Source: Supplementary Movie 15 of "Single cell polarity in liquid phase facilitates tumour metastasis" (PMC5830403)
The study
The authors look at how tumour cells that are detached and floating in liquid distribute ezrin, actin and plasma membrane. Some floating cells have a single ezrin-rich area at the cell edge, which the authors call a pole ("polarised" cells); others do not ("unpolarised"). They test whether this matters for attachment, adhesion and metastasis.

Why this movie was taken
It follows one human SkMel2 melanoma cell, classed as unpolarised, put onto a plastic surface; other movies follow cells that already have a pole. The cell stably expresses ezrin-GFP, the only marker, shown in a dark red to yellow-white colour scale (brighter is presumably more signal). Cells were detached with Versene/EDTA, kept in medium for about 1 h, seeded and imaged directly by confocal microscopy. Left panel: top view (x-y). Right panel: side view (x-z, z upwards), both reconstructed from 20 sections. One stack per minute; the printed number runs from 0 to 37, taken as minutes. No scale bar.

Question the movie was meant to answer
How are ezrin and cell shape arranged over time when a cell without a pole settles onto a surface?

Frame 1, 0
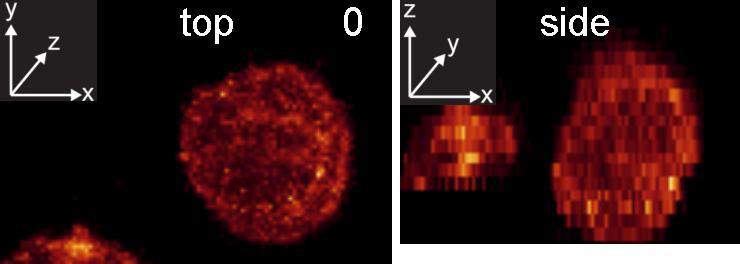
This melanoma cell, detached and not yet flattened, carries ezrin all around its periphery with no dominant pole. Ezrin is known to link the plasma membrane to the actin cortex: one end binds PIP2 and membrane proteins such as CD44, the other binds F-actin once the protein is opened and phosphorylated. It thereby supports microvilli and cortical stiffness, while an inactive pool stays in the cytosol. Ezrin-GFP reports both pools, so brightness shows where ezrin is, not whether it is active.

Versene removed the calcium and magnesium that adhesion receptors need, so the cell rounded up. Back in medium and on plastic, it can presumably re-engage integrins with adsorbed matrix proteins and spread. The movie asks whether ezrin stays even, becomes concentrated on one side, or redistributes as that happens.

For now, the outline is nearly round from above, and ezrin forms small puncta over the surface and rim, probably microvilli or small folds. A few brighter spots lie along one flank and near the base, too scattered to make a pole. From the side the cell stands tall on a base narrower than its middle, so contact is probably still limited; coarse z sampling may exaggerate its height. A neighbour, only partly in view, has a brighter ezrin patch.

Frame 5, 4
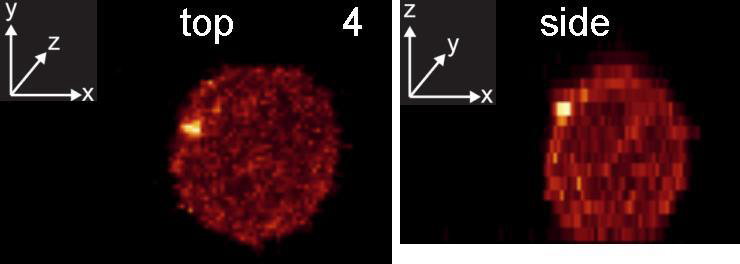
The cell is gathering ezrin into one compact focus high on its flank, well above the plastic, while its base begins to broaden. The focus is absent at minute 1, diffuse at minute 2, compact and bright by minute 3, and at the cell's edge by minute 4. Persistence over three stacks argues against flicker, unlike the flank spots at minute 0, which were gone a minute later.

This is too fast for new synthesis to be the main source, so existing ezrin was probably recruited from cytosol or nearby cortex, perhaps to a cluster of microvilli, a membrane fold or a retracting bleb, where ezrin is known to accumulate. The focus reaches the edge at nearly constant height, so movement within the cortex or turning of the cell about its upright axis fits better than tumbling. It covers under 2% of the cell seen from above. Poles in this line can be spot-like as well as cap-like, so small size does not rule out a pole, but three stacks are too few to call it one.

The outline stays round, with fine, probably microvillar, projections. From minute 2 to 4 the base grows from about half to two-thirds of the cell's greatest width; the top is also about a section lower than at the start, so part of this is probably settling. The neighbour left view within a minute, so it was probably not firmly attached.

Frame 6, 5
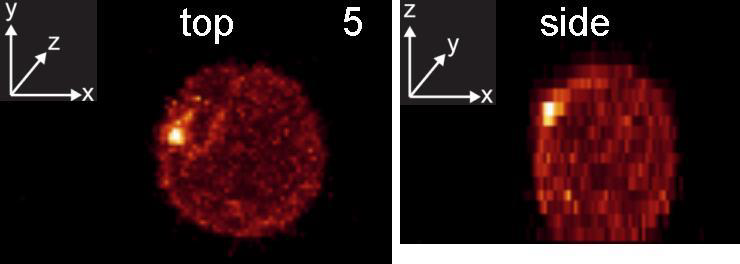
The cell keeps its ezrin focus and appears to be building around it. The spot at the upper flank is brighter and rounder, and weaker ezrin signal now extends from it over the neighbouring shoulder, with short streaks and puncta just inside the edge when viewed from above. This looks like a local cortical domain starting to enlarge, perhaps folded membrane or clustered microvilli to which ezrin is being recruited. One minute is too short to say whether the growth will last, and a slightly different orientation could also expose more of the domain.

The whole cell shifted sideways by less than a tenth of its diameter and the focus went with it, which supports a structure belonging to the cell. The focus also slid slightly along the rim, so a small turn or cortical movement remains possible. The cell is still round and tall, but its base continues to broaden slightly, to about three-quarters of its greatest width. Ezrin is therefore becoming asymmetric while the cell settles, before any extension reaches beyond the round body.

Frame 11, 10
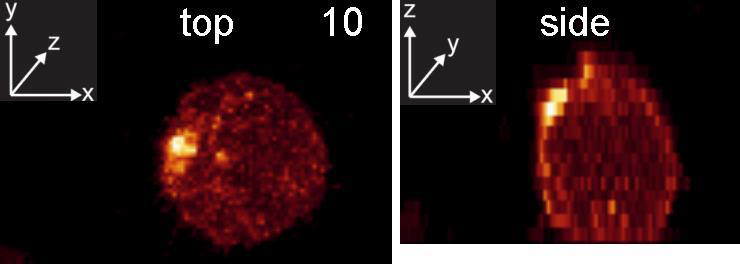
The cell is turning its small ezrin focus into a broader cortical domain, so the enlargement that was uncertain at minute 5 has lasted; the brightest area roughly doubles. The change is uneven: through minute 7 the focus loosens and elongates, at minute 8 it sits compactly on a slight bulge of the edge with puncta trailing inward, and by minute 9 it is a wider, lobed patch, largely kept at minute 10. A separate spot beside it also persists.

Puncta near the focus may have merged into it, as cortical actomyosin flow could achieve, while cytosolic ezrin binds locally, perhaps where PIP2 is rich. Stacks a minute apart cannot separate these routes. The patch stays high on the same flank, which makes continuous rolling less likely.

Ezrin also lines the adjoining cortex toward the top, where a small projection appears, and the opposite side stays weak. Meanwhile the base broadens to roughly 85% of the cell's greatest width, apart from a dim lowest section at minute 6, and the sides just above it become steeper. The contact is thus probably flattening as well as settling. A pole-like asymmetry forms alongside this early attachment, on cortex away from the plastic.

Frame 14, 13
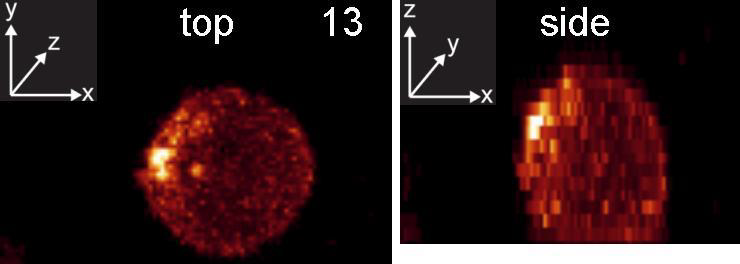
The cell is consolidating its ezrin domain along the cortex rather than gaining scattered new spots. The lobed patch tightens into a compact focus by minute 11. A smaller cluster beside it then draws close, and at minute 13 the two form one band along the edge. From minute 12, puncta also line the adjoining shoulder, while the opposite side stays weak. Clustering by cortical flow and local ezrin binding both remain possible; a row of microvilli or a fold would look similar.

The cell probably also rocks. The separate inner spot and the small apical projection shift away from the focus side at minute 11, then back at minute 12, as the focus drops from about 70% to just over 60% of cell height. This qualifies the earlier argument against rolling: partial tilting fits, and the descent need not be ezrin transport.

The base widens a little further, to about nine-tenths of the cell's greatest width, so the sides stand almost vertical. The body remains tall and no foot yet reaches beyond it, so the contact is growing by flattening rather than by clear protrusion.

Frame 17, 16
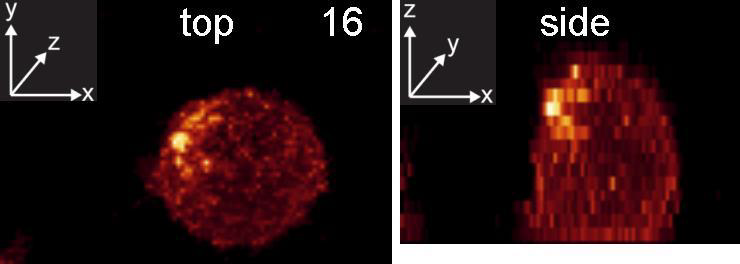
The cell appears to be passing from flattening its base to protruding, while its ezrin domain stays high on the flank. Its base widens stepwise by roughly an eighth since minute 13 and is now as wide as the body, ending in a low, weakly ezrin-labelled foot on the domain's side. A faint extension is also seen there from above. Integrin engagement and actin-driven protrusion probably underlie this, but neither is labelled. The cell remains tall, so spreading is early.

The minute-13 band was less consolidated than I suggested: it splits at minute 14, leaving a main focus and weaker spots. By minute 16 the focus lies slightly inside the rim, back near 70% of cell height, with ezrin-rich arms reaching over the shoulder. This one-stack broadening still needs confirmation.

The inner spot and apical projection hold position relative to the cell better than the focus does, favouring local cortical rearrangement over simple tilting. Ezrin is thus concentrated away from the new contact, not at it.

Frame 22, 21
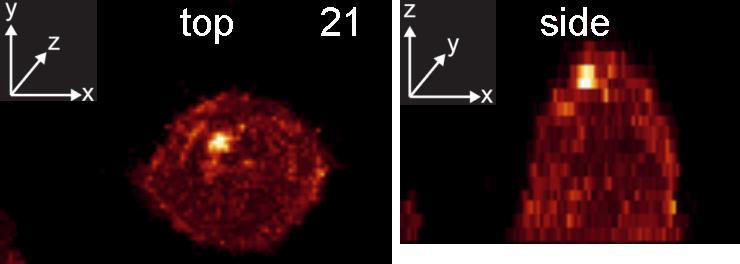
The cell is moving its ezrin domain from the flank to near its apex while it spreads at the base. The arms seen at minute 16 did not last: by minute 17 they had drawn into an oblique band reaching the apical spot. The largest shift comes by minute 18, and the domain then stays compact near the top, apart from a tail down the flank at minute 20 that mostly clears by minute 21. The inner spot fades after minute 18.

The foot on that flank stays in place and a second pointed extension appears opposite, so the base looks anchored and whole-cell rolling is unlikely. Cortical flow away from the contact, probably driven by actomyosin, would fit; the upper cell also narrows toward a cone, so reshaping could carry the domain inward. New ezrin binding at the top may contribute.

The base widens by about another eighth over five minutes, now beyond the body, and the cell remains tall. Its asymmetry points more directly away from the plastic, as a small focus that fits a spot-like rather than a cap-like pole.

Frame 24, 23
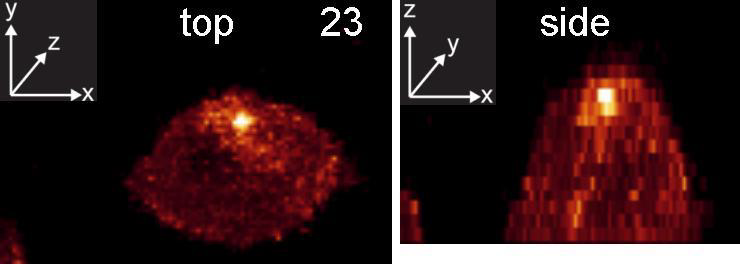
The cell appears to be spreading further while it rebuilds a broader ezrin domain around its compact focus. Scattered clusters join the focus at minute 22, and by minute 23 a wide zone of moderate ezrin signal surrounds it on the upper cortex, leaving the opposite side weaker. Local capture of ezrin and cortical flow could both contribute; because earlier arms and tails faded, this halo still needs to persist.

The base widens by about a tenth, mainly toward the second extension, while the original foot holds. The cell lengthens between them and loses a little height, consistent with growing adhesion and a relaxing or redistributing cortex. The focus descends roughly with the top, so that drop probably reflects flattening. Its sideways shift also partly follows the upper cell.

From above, however, the focus nears the rim between the extensions. This qualifies my minute-21 reading: the domain remains high and away from the contact, but off-centre rather than truly apical.

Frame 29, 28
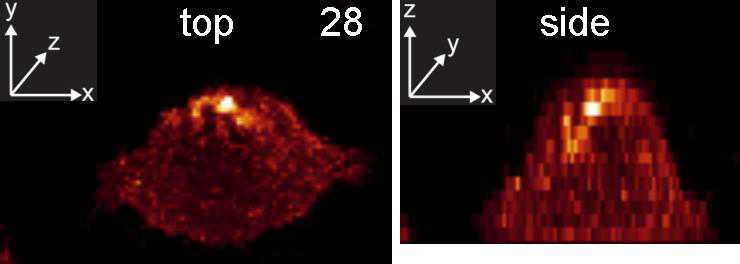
The cell is spreading along one axis while its ezrin domain stays high on the flank, beside that axis. The base lengthens by roughly a sixth to a fifth, first mainly at one end and by minute 28 at both. Low, weakly labelled extensions now flare from a still-tall body. From above, the cell barely changes across the short axis, so adhesion and protrusion are probably strongest at the two ends. Integrin engagement with actin-driven protrusion would explain this, but neither is labelled.

The broad halo I described at minute 23 shrank by about a quarter a minute later, and from minute 25 the brightest ezrin instead forms an oblique band running from near the apex down the flank, with the focus about one optical section lower and shifted to the rim. By minute 28 a lower cluster is nearly separate. Cortical flow, local binding or a refolding membrane could cause this. The halo was thus partly redrawn into the band rather than simply lost. The focus itself persists at the centre of every arrangement, so the asymmetry is sustained but its outline is unstable.

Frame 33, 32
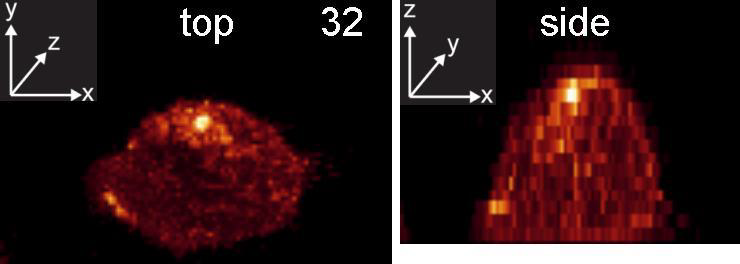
The cell abruptly pulls in one of its two extensions, so its spreading is reversible. Both ends hold through minute 31, then by minute 32 one end withdraws, shortening the base by about a seventh and the whole outline by about a sixth. Faint wisps remain beyond it, probably retraction fibres. The body shifts toward the retained end and stays tall, which fits contractile tension overcoming weak adhesions, though myosin and integrins are unlabelled. This qualifies my minute-28 inference of strong adhesion at both ends.

The ezrin domain rearranged before this retraction. The focus drops about one section by minute 29, and at minute 30 ezrin spreads in a streak over the shoulder facing the end that later withdraws, while a branch still runs down toward the other end. By minute 31 this has drawn back into a compact focus that rises near the apex and inward from the rim, where it largely stays as the cell retracts. Cortical flow or reshaping could do this, and the order alone does not show that it pulled the end in. The main asymmetry again points away from the plastic.

A second ezrin spot brightens low on the retained end at minute 32, perhaps a fold or ruffle; one stack cannot show whether it lasts.

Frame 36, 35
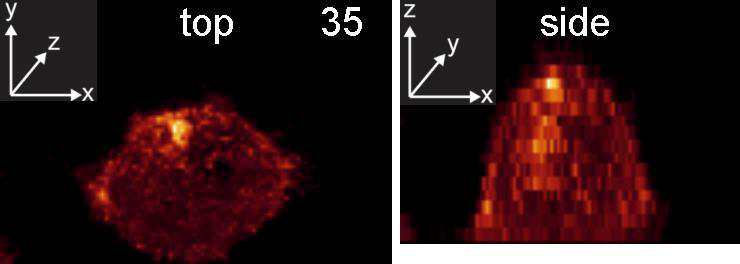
The cell holds its shortened base while its ezrin domain continues to rearrange over the upper cortex. The focus climbs to the apex and moves inward by minute 33, when the asymmetry points most directly away from the plastic. A curved tail beside it opens into a loop at minute 34, possibly the rim of a ruffle, bleb or membrane cup. By minute 35 the loop is gone, the focus is lobed and back toward the rim, and a broken ezrin band reaches down the flank to about mid-height. With the base steady, local cortical flow or membrane folding explains this better than rolling. The domain seems to wander between apex and flank rather than settle at one pole.

The low spot on the retained end lasts through all these stacks, though dimmer, so it was not flicker. It may be a fold or ruffle near that contact. The withdrawn end has not clearly re-extended, and the cell is still tall, so spreading has stalled for now.

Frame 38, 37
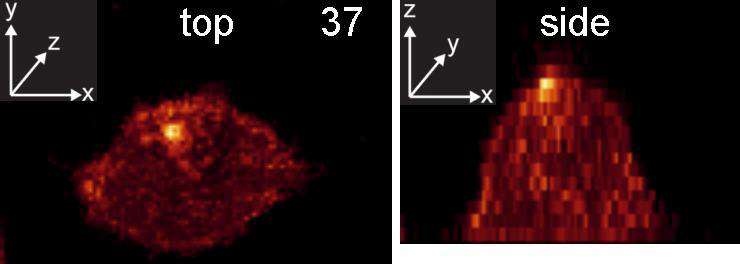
The cell condenses its ezrin back into one compact focus near the apex and makes a small renewed attempt to spread. The flank band breaks into separate spots at minute 36 and has mostly dispersed by minute 37, while the focus sits further in from the rim and brightens again, with a short inward tail. Ezrin may have flowed into the focus with the cortex or been released elsewhere, and unfolding membrane would look similar. The low spot on the retained end persists but dims.

The previously withdrawn end pushes out a short, weakly labelled point by minute 37, so the stall may be easing; one stack cannot confirm this. The cell is still tall.

Over the movie, this cell built a persistent, mobile ezrin asymmetry while its base was first broadening and before it put out extensions, then kept it mostly high and away from the plastic while adhesion advanced and retreated. "Unpolarised" therefore describes its starting state: the cell appears to have generated a pole, of the spot-like rather than cap-like kind. Whether the pole helps or merely accompanies attachment cannot be judged from one cell.

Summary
Ezrin links the plasma membrane to cortical actin, so its distribution partly reflects cortical organisation, although ezrin-GFP does not distinguish active from inactive protein. This melanoma cell began round, with ezrin distributed around its periphery (minute 0). During minutes 2–4 it gathered ezrin into a focus high on one flank, which had enlarged into a lobed patch by minute 10. Existing ezrin was probably recruited locally or carried by cortical flow. Over the same minutes the base broadened from about half to roughly 85% of the cell's greatest width, partly by settling; a foot reached beyond the body around minutes 15–16. The domain shifted near the apex by minute 18 and was compact there at minute 21. The cell then elongated on two opposite, weakly labelled extensions, while ezrin formed an oblique band down the flank (minutes 25–28). One extension withdrew at minute 32, probably because contractile tension overcame weak adhesion, and a small point re-emerged there by minute 37. The cell was still tall, with its ezrin again compact near the apex, so spreading was incomplete.

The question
The movie answers this for one cell. A cell without a pole did not keep its ezrin even. It built an asymmetric domain while its base was first broadening and before it put out extensions, then kept it mostly high on the flank or near the apex, away from the plastic, as the round cell became cone-like and elongated at its base (minutes 21, 28 and 37). The domain persisted but kept moving and changing outline. Poles in this line can be spot-like or cap-like, so this is best read as a newly made, mobile spot-like pole. In the study's other movies, a second unpolarised cell also gathered ezrin at one edge by about minutes 6–10, though its domain later broke into several foci, and a cell that started with a pole low on its flank carried it near the top within about 15 minutes as it spread. A few cells, with coarse z sampling here, cannot show how typical this is, whether contact triggered it, or whether it affects attachment.

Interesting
First, the ezrin focus arose as the cell settled, before any foot or extension. Early contact may break cortical symmetry, or the cell may do so spontaneously. Contact is favoured by other work: suspended tumour cells rarely make a new pole, and unpolarised melanoma cells form a cortical cap of actin and the related protein moesin during early adhesion (PMC6744547). The cause here is untested. Compare many cells on adhesive and non-adhesive surfaces, with a membrane marker to separate ezrin enrichment from folding and phospho-ezrin staining to test activation.

Second, the domain moved from flank to apex during minutes 16–18 while the basal foot held. This suggests actomyosin-driven cortical flow away from the contact, with moderate confidence, because reshaping or local exchange could look similar. In early-adhering melanoma cells moesin, but not ezrin, was reported to drive RhoA and myosin II activation (PMC6744547), so ezrin may be carried rather than drive the flow. Faster imaging with actin and myosin markers, photoconvertible ezrin and myosin inhibition would help.

Third, ezrin spread over the shoulder facing one extension at minute 30 and drew back to a focus at 31, just before that extension withdrew at 32; a low ezrin spot then marked the retained end, dimming by minute 37. The spot could be a ruffle or a fold produced as the body shifted. A link is speculative; imaging paxillin and membrane during repeated or induced retractions would test it.

